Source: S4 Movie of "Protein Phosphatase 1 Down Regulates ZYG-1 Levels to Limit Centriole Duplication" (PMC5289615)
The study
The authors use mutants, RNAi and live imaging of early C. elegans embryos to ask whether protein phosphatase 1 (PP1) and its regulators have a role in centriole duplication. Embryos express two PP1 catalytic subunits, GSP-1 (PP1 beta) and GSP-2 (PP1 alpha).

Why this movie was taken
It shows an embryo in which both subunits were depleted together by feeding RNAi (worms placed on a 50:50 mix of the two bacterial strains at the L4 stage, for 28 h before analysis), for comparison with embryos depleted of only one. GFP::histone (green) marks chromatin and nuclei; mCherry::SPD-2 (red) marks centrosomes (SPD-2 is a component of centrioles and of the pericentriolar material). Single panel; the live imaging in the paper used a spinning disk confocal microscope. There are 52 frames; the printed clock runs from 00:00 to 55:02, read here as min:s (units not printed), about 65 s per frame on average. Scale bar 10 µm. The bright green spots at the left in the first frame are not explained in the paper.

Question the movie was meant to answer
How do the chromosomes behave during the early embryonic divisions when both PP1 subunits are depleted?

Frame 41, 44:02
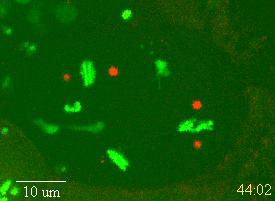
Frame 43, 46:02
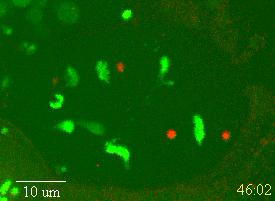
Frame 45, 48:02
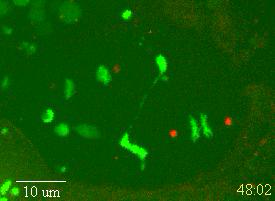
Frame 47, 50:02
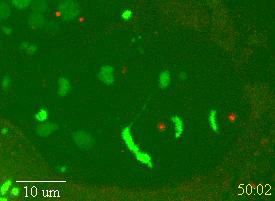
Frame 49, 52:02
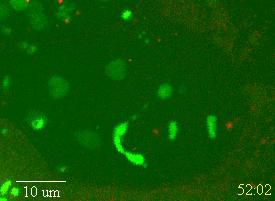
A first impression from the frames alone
Small condensed histone specks sit near the spindle pole, ahead of the tethered chromosome set. Seen: from 44:02 a cluster of two or three tiny histone specks lies about 5–6 µm beyond the upper set, on the side away from the bridge. They persist to 55:02, when they look like one short bar near a small SPD-2 focus, about 11 µm from the rounded nucleus. The notes describe specks between the sets but not these. Known: C. elegans chromosomes are holocentric, so a broken piece can keep kinetochore activity and move poleward. Inference: pieces torn from bridged chromosomes may have reached the pole while the main set was held or pulled back. They stay compact while the nucleus decondenses, so they may lie outside a functional nuclear envelope. They could also be inherited AB-bridge remnants, or debris from the nearby stationary condensed body.

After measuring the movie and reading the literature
Chromosome crumbs stay beside a spindle pole
In one cell of one worm embryo short of the enzyme PP1, tiny chromatin pieces, probably debris from broken chromosome bridges, moved along with one separating chromosome set and its spindle pole, and stayed near the pole as compact specks when the set, still tethered to its sister, slipped back.

The tests that would settle the interpretation (kinetochore, lamin and microtubule markers with fast z-stacks) are not in this movie, and the one that could be tried, tracking the specks back, failed. What follows is 1 pole of 1 cell in 1 embryo.

When chromosomes stay joined at anaphase, bridge chromatin can break and leave pieces in the cytoplasm. In this embryo, depleted of both PP1 catalytic subunits, AB divides with bridges that meet a condensed body, probably the second polar body, since a similar body follows the AB division in S5, S8 and wild-type S1. By 27-34 min the bridge to the right AB daughter is a string of histone beads left in that cell.

That cell then divides, again with a bridge. The first reader's specks are real: detected in 16 of 17 frames from 36:01, earlier than reported. When bright they are clearly green; in weak frames the two channels are closer. Across the next 8 min, including a gap of about 4 min, specks, set and SPD-2 focus move together by about 10 µm, which speaks against the stationary body at the top. At first the specks lie more to the side (about 3.6 µm) than ahead (1-2 µm); later the lead along the axis reaches about 6 µm. Then the upper set, still tethered, slips back about 5 µm, and specks and centrosome do not. The reported 11 µm gap is mostly nuclear recoil. The nucleus dims while the specks gather into a brighter bar.

So fragments outside the main nucleus, near the pole, are seen. Cause and mechanism are not. The specks lie 2.6-5.7 µm from the hand-picked SPD-2 focus, never on it, and keep its pace, so passive carriage fits as well as holocentric kinetochores. Kinetochore-free routes are known in flies. Inherited bridge pieces are slightly favoured over newly shed ones, but they would need about 7 µm in one frame, and an arm of the set points at the specks in frames 37-38. An envelope is untested.

S5 and S8 show none (0 of 2) but have no comparable broken AB bridge, so they are not a test. The P1 division in this movie shows only one-frame hits; that counter finds the specks themselves in 12 of 17 frames.

The paper reports bridges in S4 and, in passages and figures examined, no fragments. Bridges with micronuclei in C. elegans embryos are in print. This is a modest new case of bridge debris.

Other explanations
1) Inherited remnants versus newly shed pieces (0.45 / 0.3): unresolved, see above.
2) Engine, a separate question: active kinetochore- or dynein-driven poleward motion about 0.25. For: lead along the axis grows; specks stay with the pole in recoil. Against: mostly lateral at first, no convergence on the focus, no marker, 1-min frames with a 4-min gap. After recoil, specks and focus are both nearly still, so attachment and simple lack of movement look alike.
3) Debris from the nearby stationary body 0.05. Against: body fixed near (127,12), specks travel about 50 px starting 17.6 µm from it. Weakly for: they end 5.6-6.4 µm from it.
4) Second polar body fragments 0.1. The condensed body in the AB bridge is probably the second polar body: a similar body follows the AB division in S5, S8 and wild-type S1. In S4 it becomes two lumps with beads running to it.
5) Noise, compression, bleed-through 0.03. Against: 16 of 17 frames, coherent motion. For: R close to G in the weak frames.
6) Another focal plane or cell above/below 0.07; z handling not known.

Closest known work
Nearest opened: PMC5820297 (passages), LEM-3 in C. elegans embryos: bridges, lagging chromosomes and micronuclei after damage or partial depletion. Same: embryo bridges with small extra-nuclear chromatin. Left as new: pole-side specks that stay near the pole as the tethered set recoils, in one PP1-depleted cell; not found in passages read.
PMC5289615 (passages): source; bridges, no fragments found.
PMC8450109 (passages): artificial chromosomes in C. elegans either segregate or stay in the cytoplasm. Same: both fates of small chromatin. Differs: injected DNA.
PMC7886193 (passages): Drosophila acentrics move poleward on microtubules without kinetochores or form micronuclei. Differs: they lag.
PMC10307639 (passages): human chromosome fragments cluster and go to one daughter; about half of cytoplasmic DNA foci in CIP2A knockouts carry lamin B1.
PMC12714725 (passages): SDS-22/PP1, phospho-H3; no fragments found.
PMC4718638 (not opened, abstract opening): bridges rarely break in anaphase.

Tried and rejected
Noise or bleed-through as whole explanation. Movement with the stationary body. Steady march onto the pole: distance falls from 5.7 to about 3 µm by frames 41-46, then rises to 4.7 at frame 48 and ends at 3.6. 'First seen at 44:02': found from 36:01. Back-tracking through frames 30-35 failed. Synthetic-speck recovery at a low threshold was 63/63 in each test, but with 0.1-11 background hits per frame, so usable as a negative only in S8 (1 hit in 7 frames); S5 is blocky from compression. Searches on fragments, condensin, radiation and holocentric bridges found no match.

